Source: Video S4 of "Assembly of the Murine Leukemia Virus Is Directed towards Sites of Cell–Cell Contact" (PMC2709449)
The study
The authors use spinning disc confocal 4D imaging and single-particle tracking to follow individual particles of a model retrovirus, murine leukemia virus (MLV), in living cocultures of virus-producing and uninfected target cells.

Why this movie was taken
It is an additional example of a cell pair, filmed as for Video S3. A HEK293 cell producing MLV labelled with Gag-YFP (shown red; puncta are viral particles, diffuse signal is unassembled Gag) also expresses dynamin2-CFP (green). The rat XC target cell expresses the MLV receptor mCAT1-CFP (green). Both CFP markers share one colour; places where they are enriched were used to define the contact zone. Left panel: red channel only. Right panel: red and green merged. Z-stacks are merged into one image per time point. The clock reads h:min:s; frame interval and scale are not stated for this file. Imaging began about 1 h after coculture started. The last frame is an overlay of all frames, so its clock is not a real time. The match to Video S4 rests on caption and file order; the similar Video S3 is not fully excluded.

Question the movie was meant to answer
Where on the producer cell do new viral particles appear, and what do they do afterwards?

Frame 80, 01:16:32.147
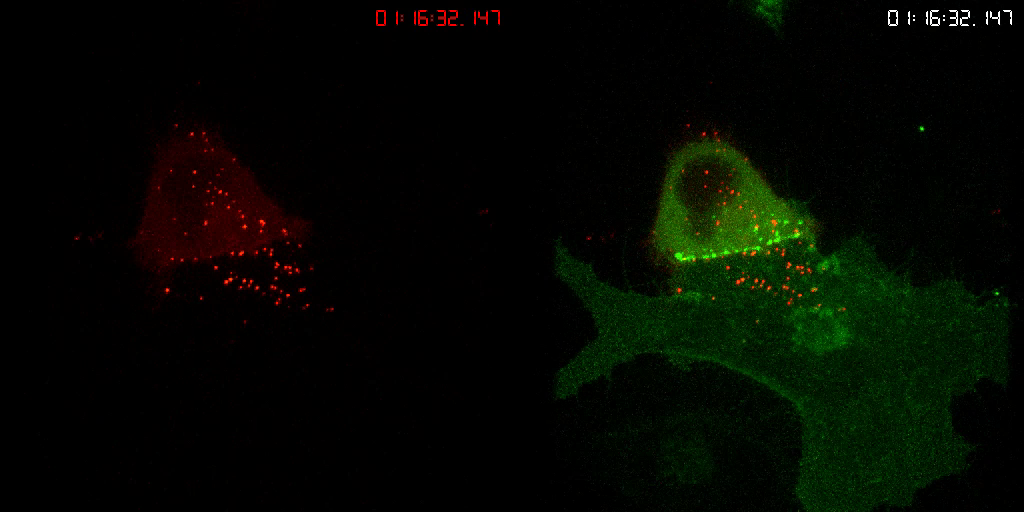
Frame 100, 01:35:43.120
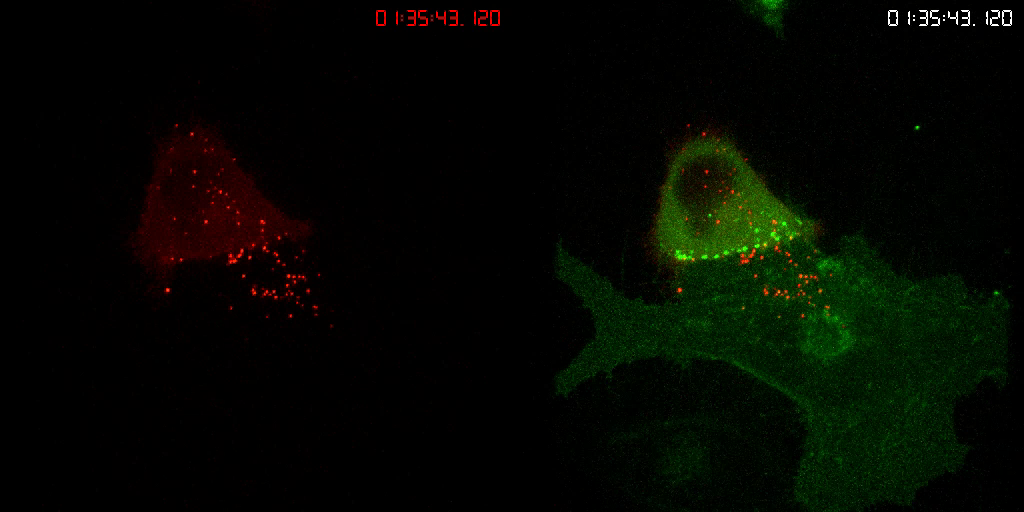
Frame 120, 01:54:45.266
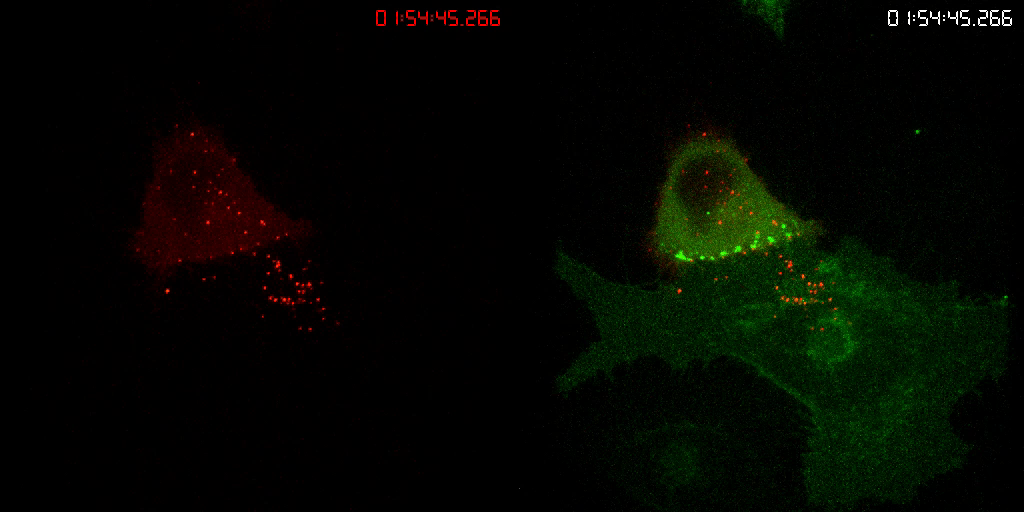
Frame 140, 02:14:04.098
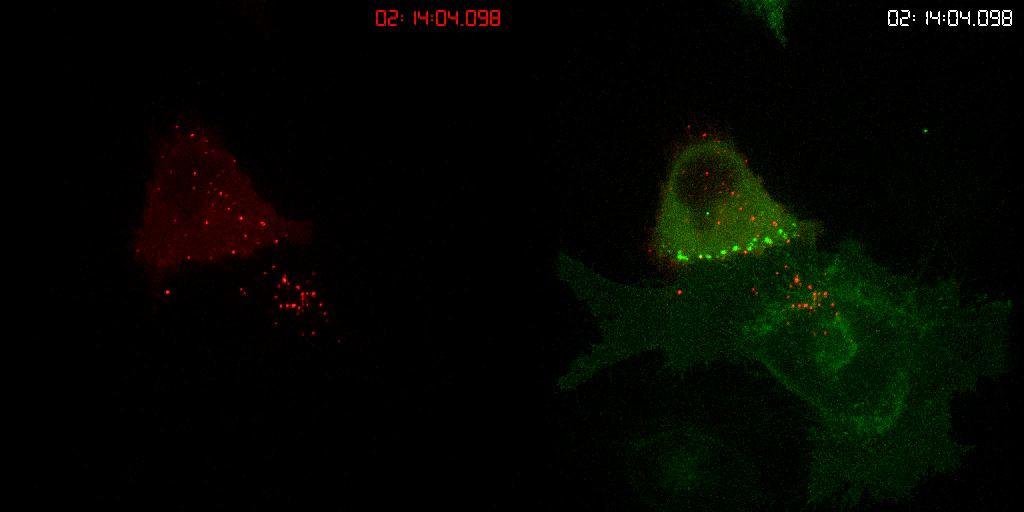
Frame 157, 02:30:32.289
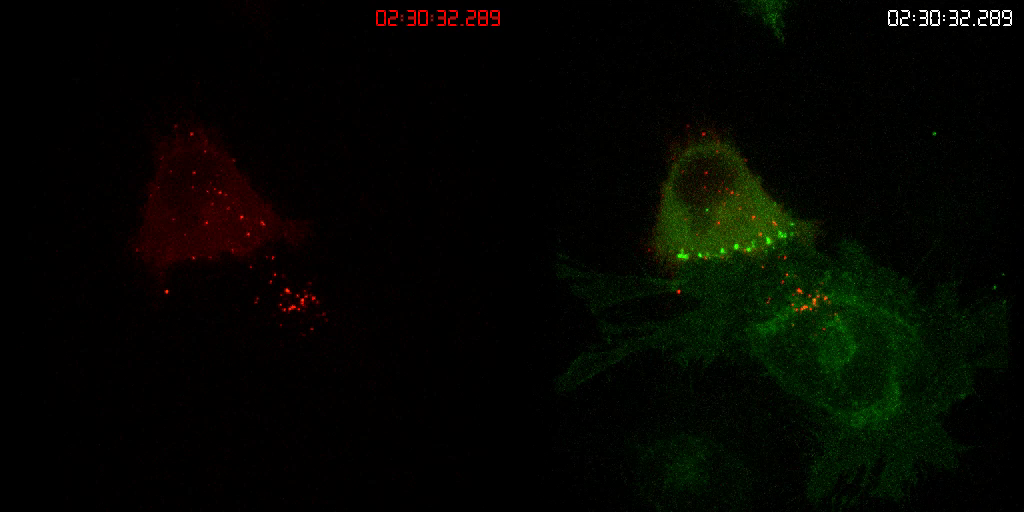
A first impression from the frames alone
Visible particle assembly at the contact stops after about an hour although diffuse Gag is higher than at the start. Seen: about 20 Gag-YFP puncta brighten at or just behind the contact during the first hour. After about 61 min none is clearly seen growing, yet diffuse Gag has risen by about half and stays high, and the cells remain in contact. Inference: something other than Gag supply limits assembly, such as contact-specific sites, Env at the junction, available receptor, or a Gag pool that is cytosolic but not competent to assemble. Caveat: labelled particles fade, the diffuse background is higher, and the few births elsewhere also decline, so weak buds may be missed.

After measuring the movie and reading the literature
Virus budding nearly stops while Gag remains
In this one filmed cell, detected births of new mouse-retrovirus particles fell from 36 in the first 66 frames to 2 in the next 74, although the virus's building protein was still plentiful; one other film stopped clearly, one gave mixed results and one did not stop, and the cause, including harm from the filming itself, is untested.

The tests that would settle the cause could not be run: no unimaged control, no change of light dose and no fresh target cell. What follows is a confirmed timing in one cell, with uneven repeats.

In this movie, births of new retroviral particles nearly stop although diffuse Gag is higher than at the start. The detector finds 36 births up to frame 66 and 2 in frames 67-140. Loose settings leave 10 mostly dim candidates late, strict ones none. Simulated buds added late at the contact are recovered 53 of 55 times at early brightness and 54 of 56 at half brightness, so fading is not the reason; buds at a quarter of that brightness would be missed at any time. The detector finds fewer births than the authors' 60.

Diffuse Gag rises 28% over the cell and 50% beside the contact. The contact keeps its CFP enrichment, though its green puncta fall from 22 to 12. So visible Gag is not what runs out. Whether the limit lies at the contact or in the whole cell is less sure: births outside my contact strip go from 17 to none, but the authors, with a wider contact zone, count only 9 outside.

Of three other movies measured, Video S7 stops clearly: 53 births by frame 68, then one, with late simulated buds recovered. Video S3 is mixed: the authors list 52 births, all by frame 76, but my detector reports 47 by frame 75 and 15 later, at least one of which looks real. Video S5, filmed every 99 s, does not stop, although its mask was loose and its sensitivity untested.

Videos S3 and S4 share a clock and were probably one run, so they are not independent. The movies that stop have 54-60 s intervals. Light or stage stress is therefore as likely as an intrinsic end of assembly, about 40% each. Against light stress, Video S5 passes 76 exposures, but dose is unknown.

The paper prints the timing for Video S3 in Table S1 without discussing it in what I read; for this movie it gives totals only. Its account of assembly ending, in COS-1 cells, ties it to contact loss. The nearest known work, on HIV-1, already found that assembly sites form in a short period per cell and that cytosolic Gag does not predict assembly. New here is a counted fall with a detection limit, in MLV, with the contact still present: a new case of a known kind.

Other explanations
1. Light damage or shared stage conditions (about 40%). FOR: S3 and S4 share one clock to within half a second and multi-position imaging was used, so they are probably one run; S4, S7 and the authors' S3 list stop at frames 66-76 at 54-60 s intervals, whereas S5 at 99 s does not stop. AGAINST: S5 makes births after more than 76 exposures; diffuse Gag keeps rising in S3. Dose per frame is unknown.
2. Exhausted contact-specific sites, Env or receptor, as the reader proposed (about 10%). FOR: contact puncta decline; most author-counted births are at the contact. AGAINST: births elsewhere also end, with small numbers.
3. Contact down-regulation, the paper's Phase IV (about 5%). FOR: green contact puncta fall from 22 to 12. AGAINST: no separation, and the CFP ratio holds, unlike Fig 12.
4. Missed births (about 5%). Rejected at half brightness or more; open for buds at a quarter of early brightness.
5. Depletion of Gag: visible Gag speaks against it; unlabelled Gag and GagPol are unseen, so their depletion is not excluded.

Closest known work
PMC2766258 (HIV-1 assembly and release; passages opened) is nearest: assembly sites form 'during a relatively short period after onset of assembly in an individual cell', accumulating over 1-2 h; cytosolic Gag is relatively constant; some cells stay bright for hours with no particles, and further initiation factors are suggested. Left as new: a counted fall with a measured detection limit, in MLV, with a contact still present.
PMC2709449 (source; opened): Table S1 shows the same timing in another cell without comment, and Fig 12 shows assembly ending with contact loss. Here the contact persists.
PMC3386619 (review; passages opened): puncta accumulate over about 2 h; no measured stop in those passages.
PMC6334456 (abstract only, a lead): Env and Gag at HIV synapses.

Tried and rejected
Bleaching or background hiding births: rejected down to half brightness. Focus loss: some stationary spots stay bright. Splices: one repeated frame only. Dim late red dots as weak buds on CFP puncta: red at green puncta (17-25 late) is mostly no higher than at an offset (10-28), so no evidence. A combined script returned nothing, probably timed out, and was rerun.
RESULTS AGAINST MY READING: S3 detector births after frame 75 number 15, 8 of them in the contact strip against 23 before; some are false, but one at frame 103 looks like a real growing spot. Recovery of simulated buds in S3 is only about 70-85% at early brightness in all windows. S5 does not stop; it had a loose mask and no simulated-bud test, and gave 40 or 19 births by threshold where the authors count 31.
A sudden switch-off is withdrawn: the main movie and Table S1 both decline in steps.

